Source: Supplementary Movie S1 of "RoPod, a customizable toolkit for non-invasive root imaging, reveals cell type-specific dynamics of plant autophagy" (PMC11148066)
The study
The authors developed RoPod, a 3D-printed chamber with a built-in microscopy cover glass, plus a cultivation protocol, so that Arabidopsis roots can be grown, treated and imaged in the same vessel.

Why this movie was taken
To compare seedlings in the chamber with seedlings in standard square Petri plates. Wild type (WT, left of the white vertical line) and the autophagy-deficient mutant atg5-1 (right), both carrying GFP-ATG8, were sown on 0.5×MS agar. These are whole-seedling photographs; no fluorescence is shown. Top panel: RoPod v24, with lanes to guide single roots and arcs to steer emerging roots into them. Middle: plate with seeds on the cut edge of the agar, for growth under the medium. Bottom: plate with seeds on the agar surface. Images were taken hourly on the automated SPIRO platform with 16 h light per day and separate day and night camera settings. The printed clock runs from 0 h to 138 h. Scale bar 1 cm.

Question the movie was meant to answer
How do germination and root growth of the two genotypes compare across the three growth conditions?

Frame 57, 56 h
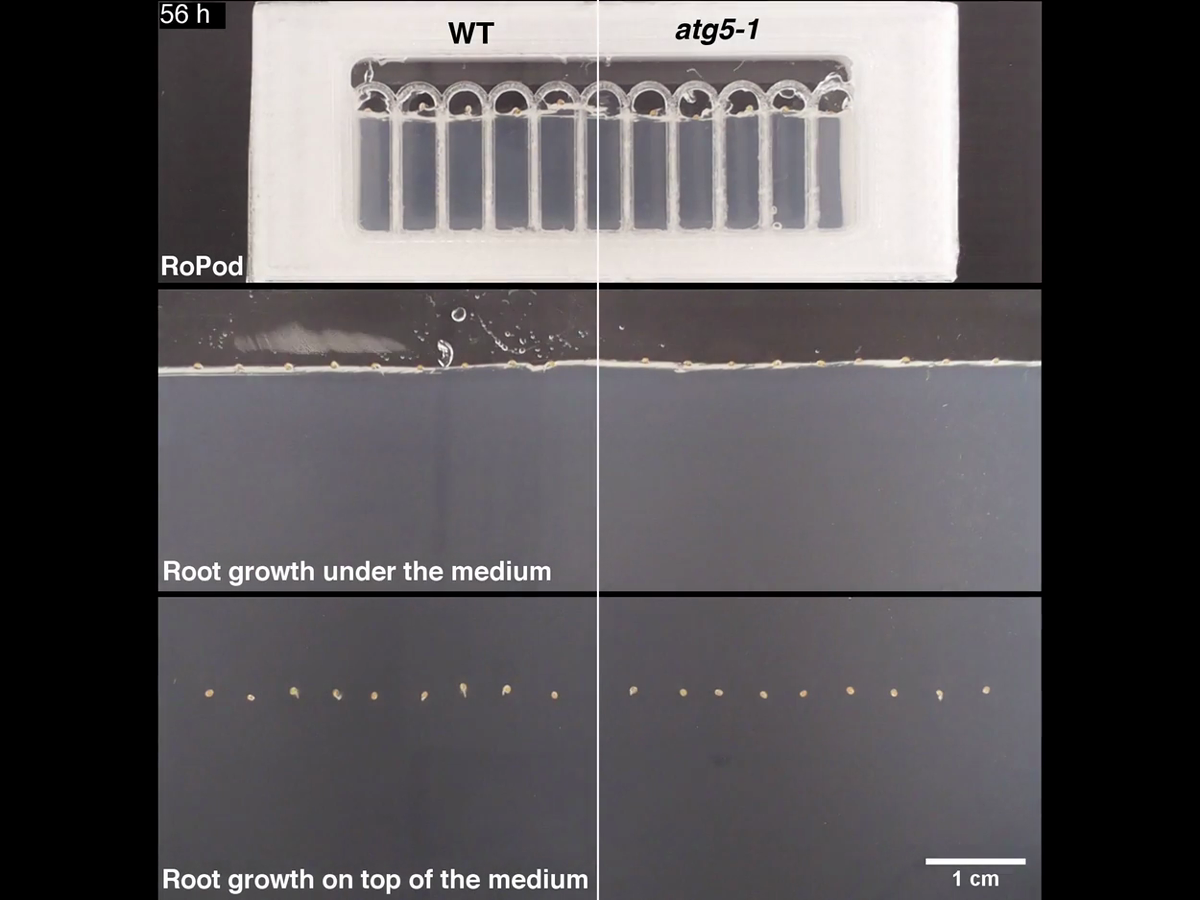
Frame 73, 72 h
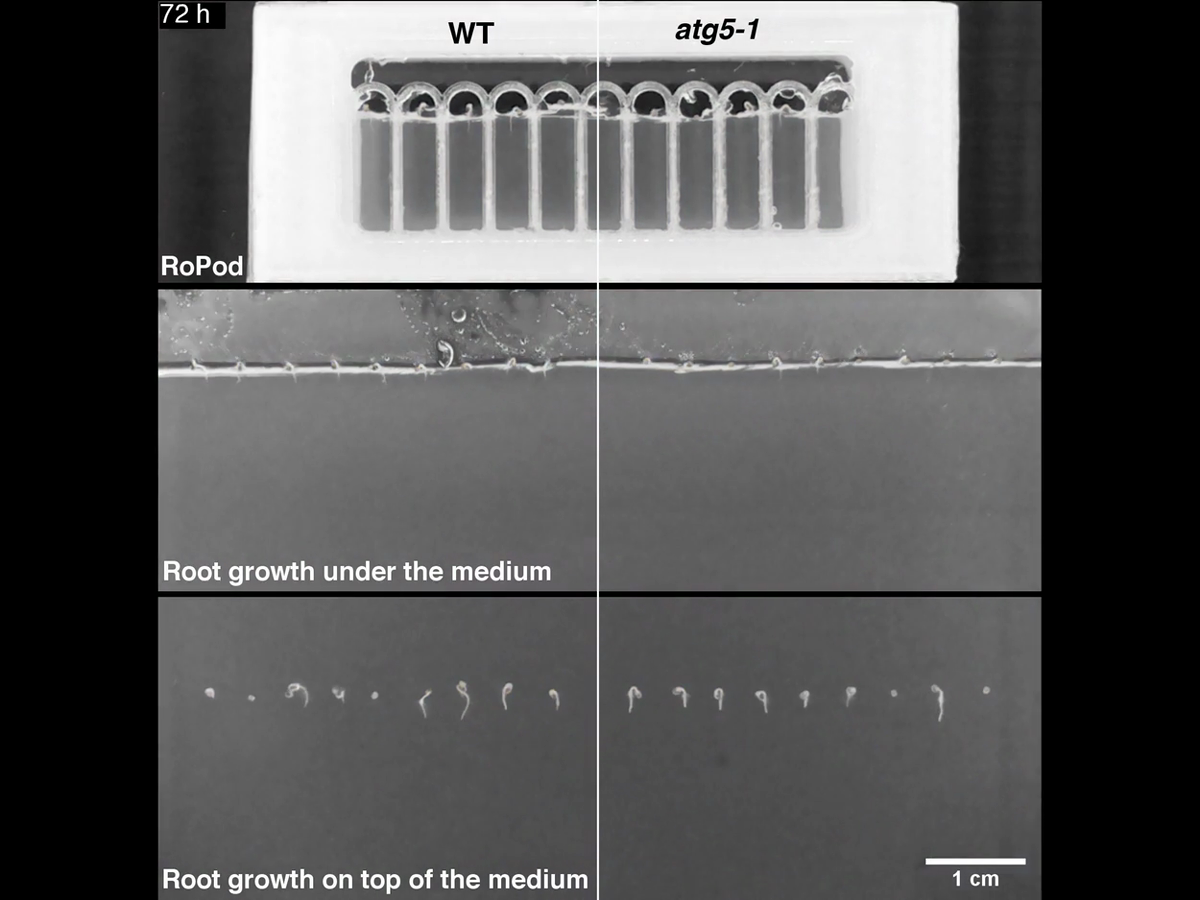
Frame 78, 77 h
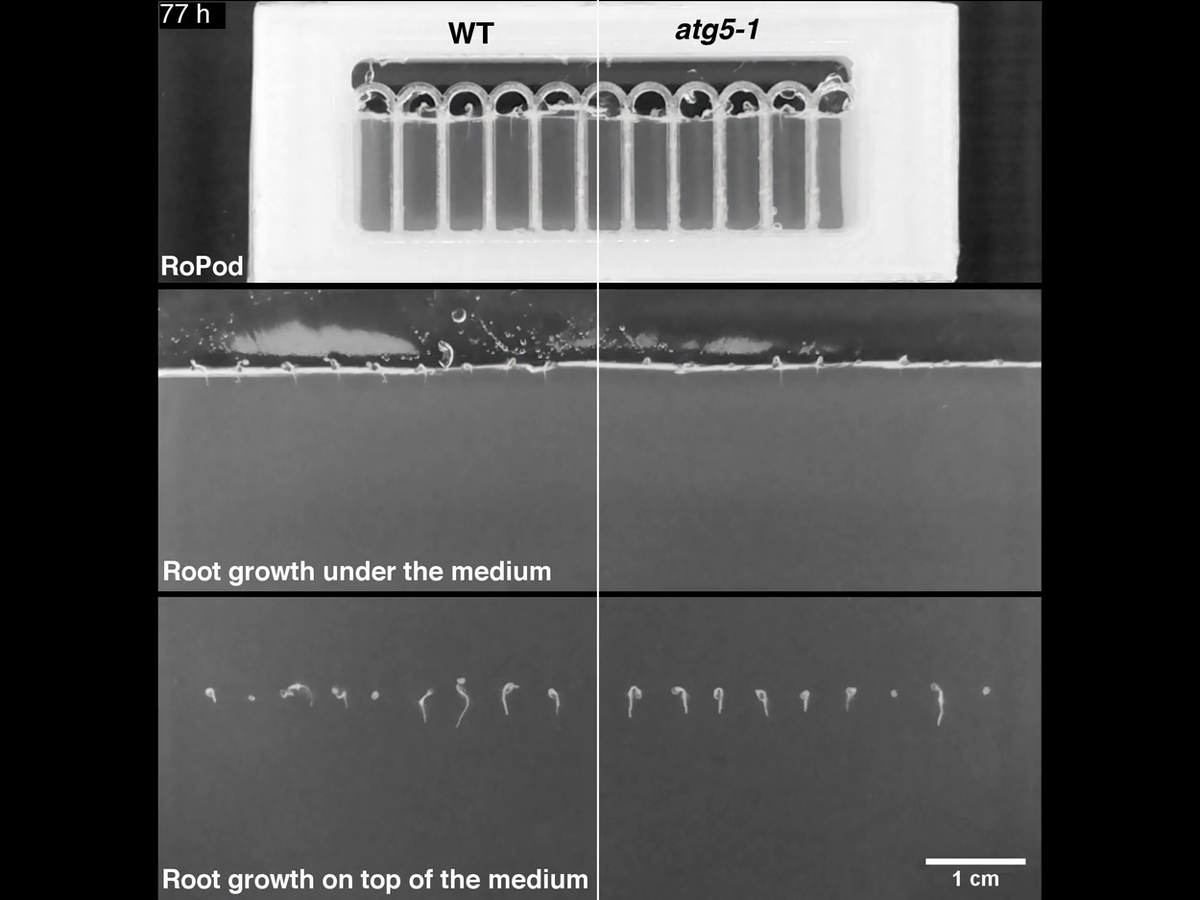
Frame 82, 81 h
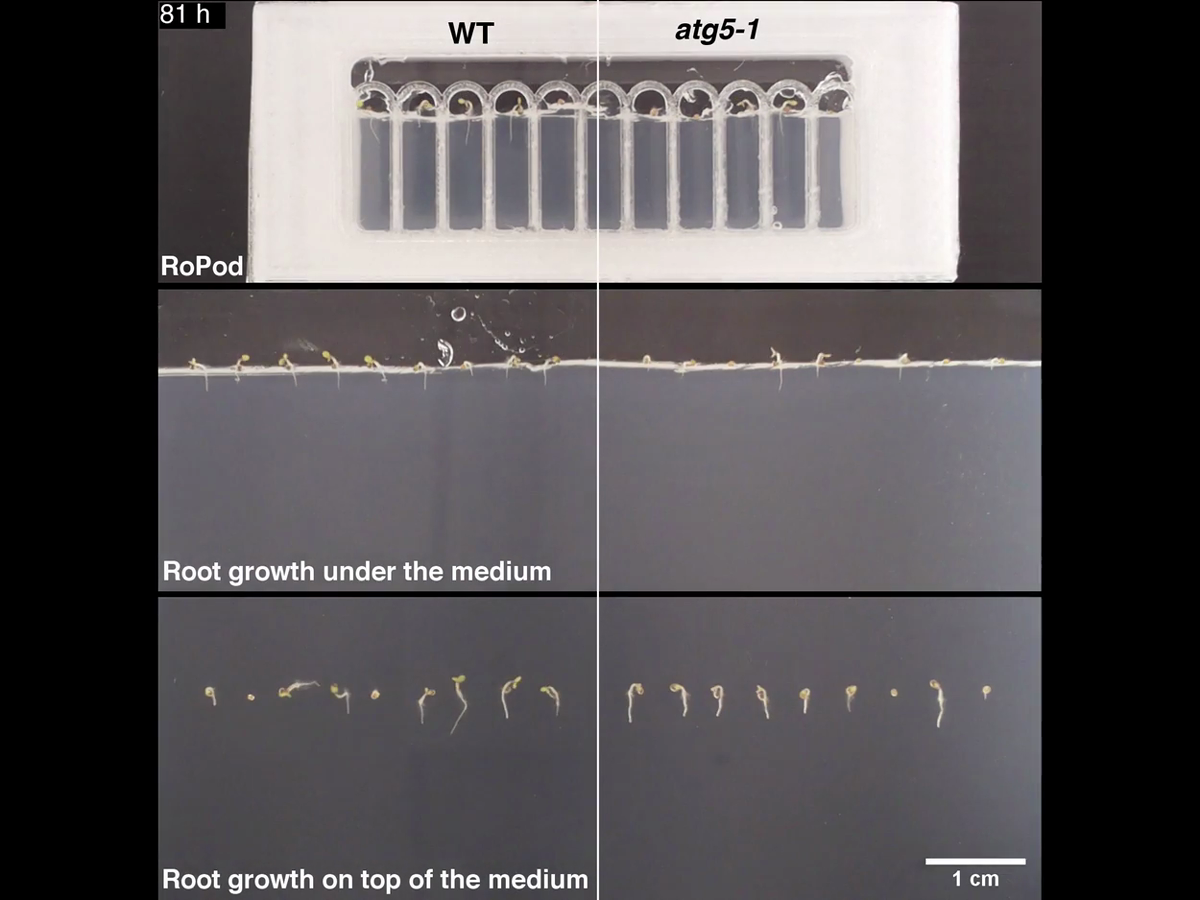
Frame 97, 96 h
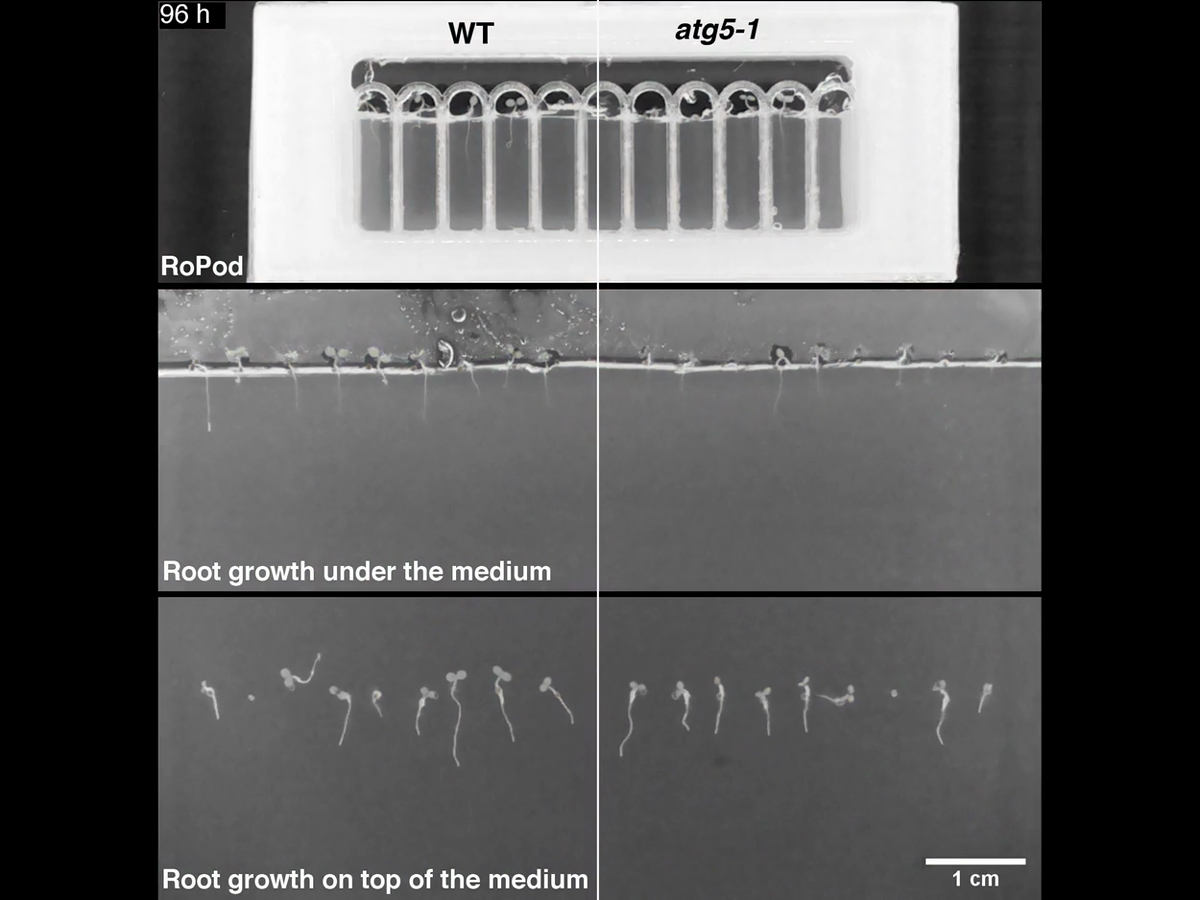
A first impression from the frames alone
The mutant disadvantage depends on growth condition: small on the surface, large and split into leaders and laggards at the cut edge and in RoPod. Seen: on the agar surface, mutant roots form a fairly uniform group close to wild type. At the cut edge two mutants lead strongly and the rest are small, late or ungerminated, while every wild-type seedling establishes. In RoPod two mutants open large cotyledons early and the others lag. The deepest mutant root still rivals enclosed wild-type roots, so the difference lies in how many seedlings establish well, not in top speed. Inference: seeds perched on an edge may have poorer water contact, need to push into a gel, or experience less oxygen, and autophagy might buffer such stress. Seed placement, seed age and small numbers are equally possible.

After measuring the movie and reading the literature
Mutant seeds sprout late at the gel edge
On one plate, six of nine autophagy-mutant seeds sown on the cut edge of the gel sprouted later than every normal seed there or not at all, while on the open surface the two groups sprouted at similar times; a direct test does not show that sowing place really changes the mutant's handicap, and the cause was not tested.

The main claim, that the mutant's disadvantage depends on growth condition, did not pass its direct test: the genotype-by-condition interaction between edge and surface gives p=0.23 for emergence and 0.26 for cotyledon area. The greater mutant spread at the edge is also not significant (p=0.33). One plate and one chamber were measured, with genotype always on the same side.

What is seen is narrower. On the cut edge all nine wild-type seeds emerge by 72 h. Of nine mutants, three emerge within that range (58, 60, 65 h), five emerge at 74-93 h and one never does (p=0.003). The two promptest mutants make 1.48 and 1.08 cm of root, inside the wild-type range, so the leader/laggard split is largely one of germination time. It is not only that: 50 h after emergence, edge mutants have about 0.65 of wild-type cotyledon area; the surface ratio is 0.71-0.77 and not significant.

On the surface emergence is 57 v 60 h and root length does not differ. Wild type is uneven there: three of nine are late, one after about 118 h. In the RoPod three of five mutants emerge near 88-95 h and one of five wild-type seeds never does; neither emergence nor cotyledon area differs significantly. Two other RoPods in Fig. 1g look similar or worse on the right, but their genotype is inferred and bare lanes may be unsown.

The paper plots final root length for all six groups (Fig. 1i). Mutant roots under and on top of the medium differ, but the genotypes share a letter within each condition. There the strongest two-cluster group is wild type under the medium (about 8 of 18), which is the reverse of this movie and speaks against a mutant-specific split. Germination timing is not reported in the passages read.

The likeliest account is late, scattered germination of these mutant seeds at the edge. The Methods passages read mention no stratification, matched lots or randomised positions, and atg5 seeds are known to be lighter with altered reserves (PMC6018931), so seed quality or dormancy is a natural cause (inference). Against it, surface seeds, presumably of the same lots, were on time. A role for autophagy in edge stress is untested. The deciding experiment needs matched, stratified, interleaved lots on several plates, a second allele and a complemented line.

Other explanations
Probabilities are not exclusive.
1. The condition-dependence is chance (nine seeds per group): about 50%. For: interaction p=0.23 and 0.26; Brown-Forsythe p=0.33; Fig. 1i shows no mutant-specific split. Against: edge delay p=0.003; RoPods point the same way.
2. Position or humidity, about 20%. For: mutant is always on the right and condensation varies along the edge. Against: no left-right trend among edge mutants; right-hand surface mutants were on time.
3. Roots hidden in depth: about 15% as a major cause of the root-length difference, nil for germination. For: 2 of 9 WT have short visible roots under big cotyledons. Against: emergence and cotyledon measures do not use roots.
4. Autophagy buffers an edge-specific water, mechanical or oxygen stress: about 8%. For: larger delay at edge and in RoPod; autophagy mutants are reported sensitive in the hypoxia/ethanol response (PMC7583018, abstract only). Against: interaction not significant, no stress measured, one allele, weaker age-matched deficit also on the surface.
5. A general, condition-independent mutant slowing of cotyledon growth: about 35% as a contributor. For: age-matched ratios below 1 in both plate conditions. Against: surface not significant; the simple area-per-hour comparison in RoPod gives p=0.90.
6. A fixed limit on mutant root speed at the edge: about 5%; 1 of 9 mutants reaches 1.48 cm against a WT maximum of 1.68.

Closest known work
PMC6018931 (opened) is the nearest: atg5 seeds show more abortion, early browning, lower dry weight and abnormal storage protein. Same gene and a plausible seed-quality basis; it differs in studying seed development, and I found no germination timing or sowing-condition comparison in the passages read. What is left as new is only the germination timing of atg5-1 at a cut edge on one plate.
PMC11148066 (source, opened): same plants; final root length only.
PMC6019011 (opened): atg5/atg7 growth and fitness; seeds cold-treated 48 h and ages counted from radicle emergence; no germination delay in the passages read.
PMC7583018 (abstract only): autophagy mutants in submergence/ethanol response; not germination.
PMC7238110, PMC3991739 (abstracts only): delayed germination in other mutants.
Nine searches found no paper testing atg5 germination on agar edge v surface; a search of titles and abstracts is not proof of absence.

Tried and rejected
Area per hour since emergence (edge p=0.015, surface 0.32, RoPod 0.90) was replaced by area at fixed age, because greening lags emergence and the ratio penalises late seedlings. Automatic day/night detection by colour failed, so daytime frames were picked by hand. Mutant RoPod roots were mostly not traceable (hidden at lane walls); only one full and one partial trace. The latest WT surface seed was entered at 125 h in a check and 119 h; it is last either way. A label swap in Fig. 1i was considered and rejected: the plotted WT group lacks the 0.45-0.65 cm values of the movie's mutants. No further test was possible within the call limit.

